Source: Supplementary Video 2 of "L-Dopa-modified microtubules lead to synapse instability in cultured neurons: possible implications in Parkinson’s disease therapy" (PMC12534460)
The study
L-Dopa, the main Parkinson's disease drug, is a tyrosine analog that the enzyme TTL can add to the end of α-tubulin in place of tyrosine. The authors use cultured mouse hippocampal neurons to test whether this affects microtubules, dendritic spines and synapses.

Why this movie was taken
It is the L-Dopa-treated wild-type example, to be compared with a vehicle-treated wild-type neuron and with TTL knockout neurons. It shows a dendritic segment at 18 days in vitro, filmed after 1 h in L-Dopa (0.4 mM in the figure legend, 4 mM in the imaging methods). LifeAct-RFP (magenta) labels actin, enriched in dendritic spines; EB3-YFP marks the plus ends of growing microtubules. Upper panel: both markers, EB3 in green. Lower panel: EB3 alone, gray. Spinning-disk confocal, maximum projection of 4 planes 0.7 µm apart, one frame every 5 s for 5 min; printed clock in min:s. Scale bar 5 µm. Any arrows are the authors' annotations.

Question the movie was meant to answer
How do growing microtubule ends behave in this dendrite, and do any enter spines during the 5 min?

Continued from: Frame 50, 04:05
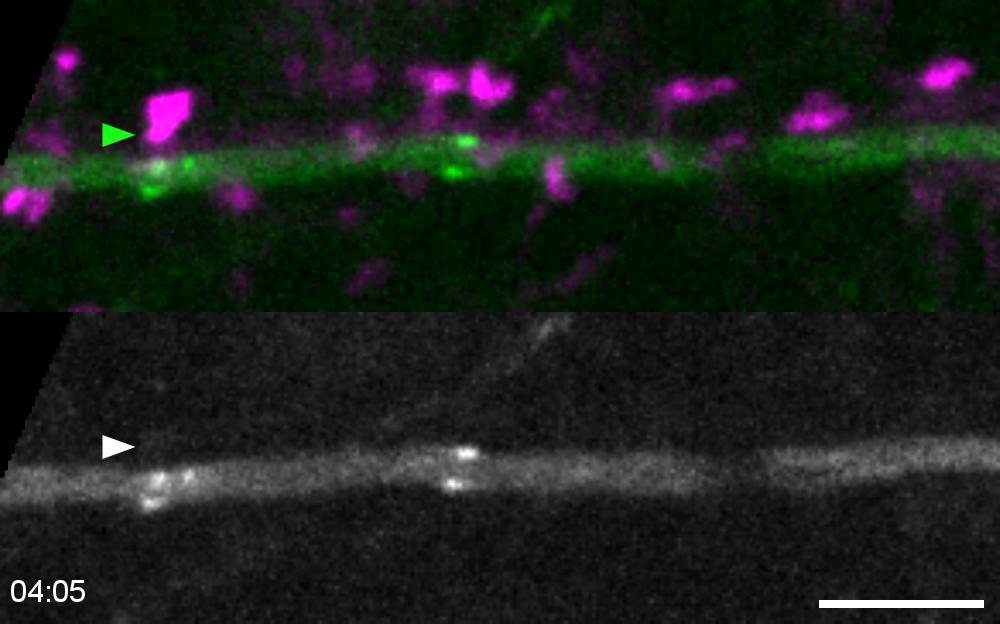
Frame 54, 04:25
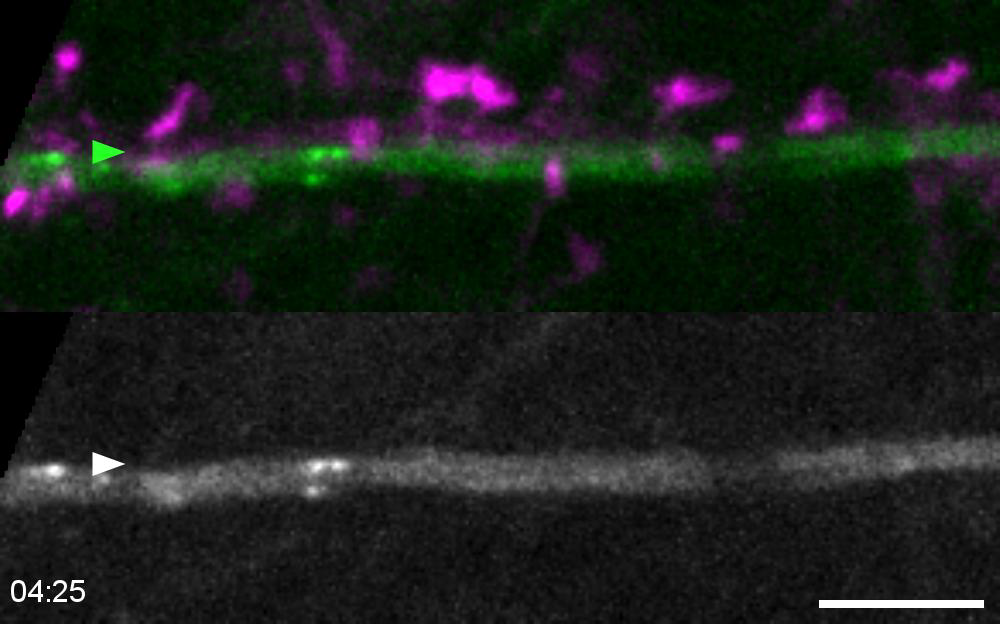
The microtubule ends gathered at the entered spine's base were mostly not held there. Two leave in tandem along the shaft edge on that spine's side, averaging about 0.23 µm/s, with the follower closing the gap from about 1.5 to 0.7 µm. A third spot, at the opposite edge, loses its EB3 by 04:10. The lead pair's onward growth favours transit or restart at the spine base over lasting capture.

One mid-shaft end disappears by 04:15, while its opposing partner continues at about 0.2 µm/s along the other edge and draws level with the tandem pair by 04:25, again suggesting separate tracks. New EB3 spots also appear at the near end of the segment.

No EB3 clearly re-enters the spine. Its actin head holds its full size until 04:10, then narrows within 15 s from a broad block to a slim, dimmer rod of about a fifth the area, probably through actin loss or rearrangement, although tilting out of the imaged planes could contribute. The narrowing follows the loss of EB3 from the head by some 20–35 s, but earlier remodelling means causation cannot be inferred.

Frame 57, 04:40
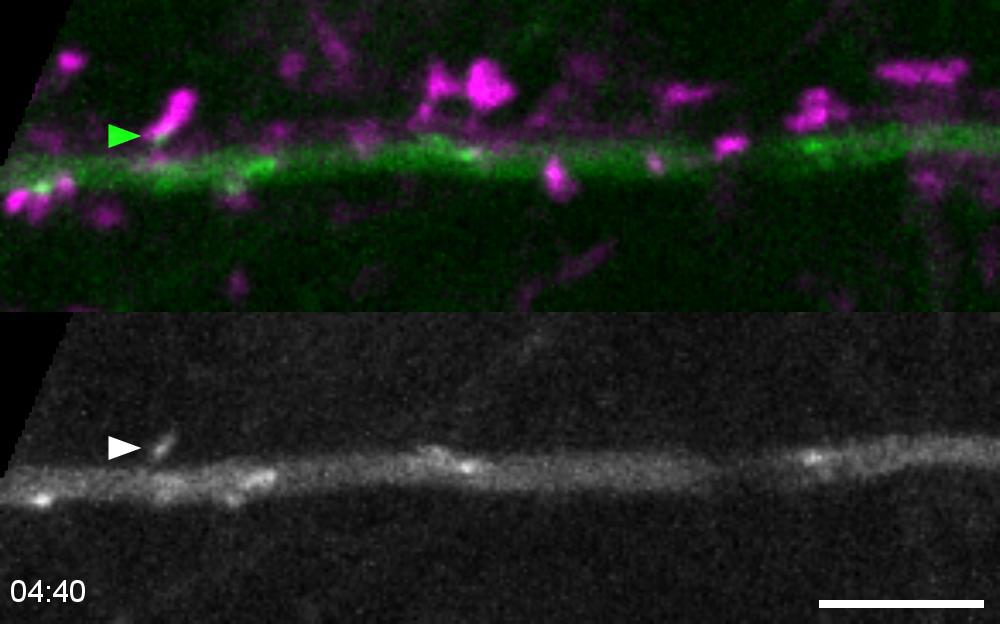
A second growing end enters the same spine, and this case is clearer. At 04:35, EB3 sits at the shaft edge beside the spine's base; by 04:40 a streak has cleared the shaft and lies in the neck, reaching the lower actin-rich head. It advances about 1.2 µm in 5 s, roughly 0.23 µm/s and faster than the first entry, so this neck does not always slow growth. The microtubule probably came from the bright comet approaching from the near end, but its path in between is unclear. Repeated entry suggests a favoured site, perhaps through local actin or plus-end capture. The actin head had already thickened and brightened by 04:35, before EB3 entered, so this entry did not start the recovery.

In the shaft, the tandem pair continues at about 0.26 µm/s. Behind it, two ends apparently pass along opposite edges at 0.15–0.2 µm/s. Another approaches the thin stretch at about 0.2 µm/s, still growing.

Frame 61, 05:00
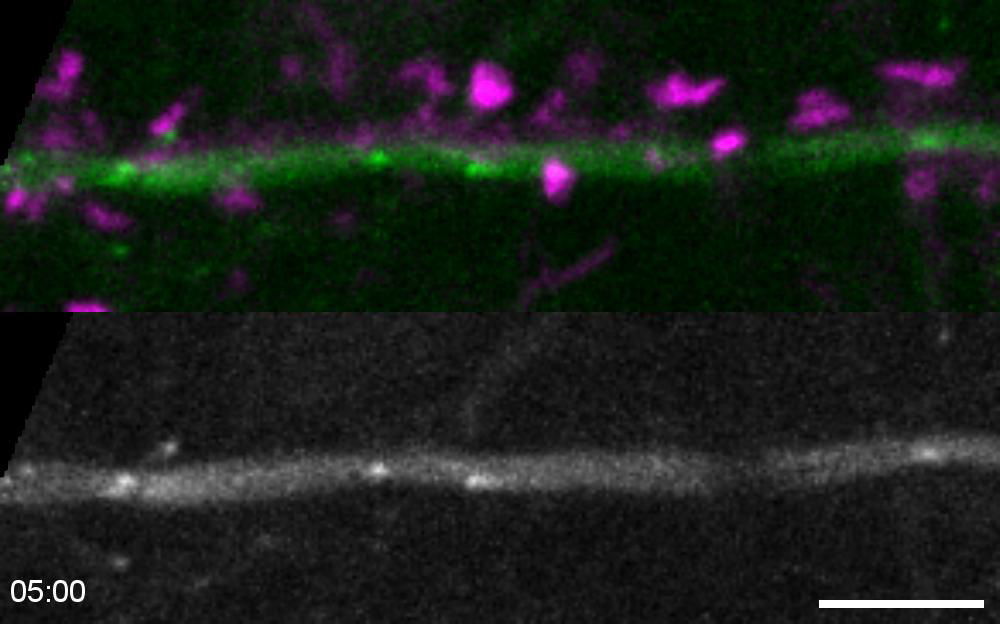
A third growing end turns into the same spine, and this time its path is traceable from the shaft. The second entry reaches the actin head at 04:45 and loses its EB3 by 04:50, probably by pausing or catastrophe. A separate comet then comes from the near end at about 0.2–0.28 µm/s, slants across the shaft, breaks past its edge at 04:55 and lies in the neck at the head's base by 05:00, slowing to about 0.17 µm/s. The authors do not mark this one, and the movie ends before it clearly enters the head. An oppositely growing end passes the same base at about 0.25 µm/s without turning in, so orientation or track position may help select which ends enter. The actin head shrinks steadily from 04:45 to 05:00, even as this end arrives, so entry does not immediately enlarge it.

Beyond the opposite flank, EB3 reappears at 04:50 beside an actin patch, close to where an unassigned off-shaft spot sat at 03:00–03:20, and creeps on at under 0.1 µm/s. The recurrence suggests a long thin protrusion or a crossing neurite there, with no visible link to the shaft.

The mid-shaft tandem pair and the end nearing the thin stretch lose their EB3, while other ends keep growing both ways. After L-Dopa, growth and brief, repeated entry into one spine persist here; whether their frequency is altered requires many neurons.

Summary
Microtubules in this dendrite grow along the shaft in both directions, the mixed polarity typical of dendrites, while actin-rich spines on its sides keep remodelling. EB3 marks only elongating ends, so lost EB3 means pausing, catastrophe or leaving the imaged planes, and retreat is invisible. After an hour of L-Dopa, ends mostly grew at 0.15–0.35 µm/s. For most of the first three minutes they passed spine bases without entering; EB3 under the mid-shaft head at 02:40 was two opposing ends meeting in the shaft. The exception was faint EB3 that cleared the shaft at 02:25 and overlay a small spine at 02:45–02:50, plausibly a slow visit. From 03:35 that same spine became the focus. EB3 reached its head by 03:45 and was gone by 03:55. A second end lay in the neck at 04:40, reached the head at 04:45 and lost EB3 by 04:50. A third reached the neck by 05:00. The spine's actin was enlarging before the first clear entry, grew further until 04:10, collapsed, recovered before the second and shrank again afterwards.

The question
Partly answered. Ends grow both ways through the shaft, vary in speed, stop and reappear, and usually pass spines. Some do enter: one probably at 03:40–03:50, one more clearly at 04:35–04:45, and a third, traceable from the shaft at 04:55–05:00, reaches the neck, but the movie ends before head entry is clear. All use the same spine, as does the fainter visit around 02:25–02:55. The two completed clear visits leave EB3 visible outside the shaft for only about 10–15 s. Identities at the crowded base are uncertain, and projection limits depth. The authors also mark entries in their vehicle-treated and TTL-knockout example dendrites, so entry itself is not specific to L-Dopa; single dendrites cannot show whether its frequency changes.

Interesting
1. One spine receives all the convincing entries, three within 80 s, and probably an earlier one. Unstimulated cultured hippocampal spines, held in an NMDA-receptor blocker, had about 0.44 entries per hour, rising with NMDA-receptor activation (PMC3214068), so local synaptic activity or actin could favour capture here. Moderate confidence; test with longer volumetric imaging, calcium reporters and local glutamate uncaging.

2. This spine's actin grew for some 20 s after the first clear visit lost its EB3, then shrank to about a fifth; after the second it shrank at once. Entry may feed actin growth after a delay, or a remodelling spine may simply admit microtubules. Its actin also flickered early on, with no clear EB3 visit, so spontaneous fluctuation could explain both. Low confidence, from two cycles; test by aligning many entries with actin intensity, against unentered spines, and by acutely blocking either polymer.

3. About six ends growing toward the thin, EB3-poor stretch lose EB3 at its far border, several slowing first, and others stop at its near border. It could be a site of arrest, perhaps at stable microtubule ends or organelles. Equally, a shaft dipping out of focus would slow and hide ends, and diffuse EB3 also falls to about a quarter there. Moderate confidence in recurrence, low in mechanism; test with a volume marker, deeper stacks and a stable-microtubule label.

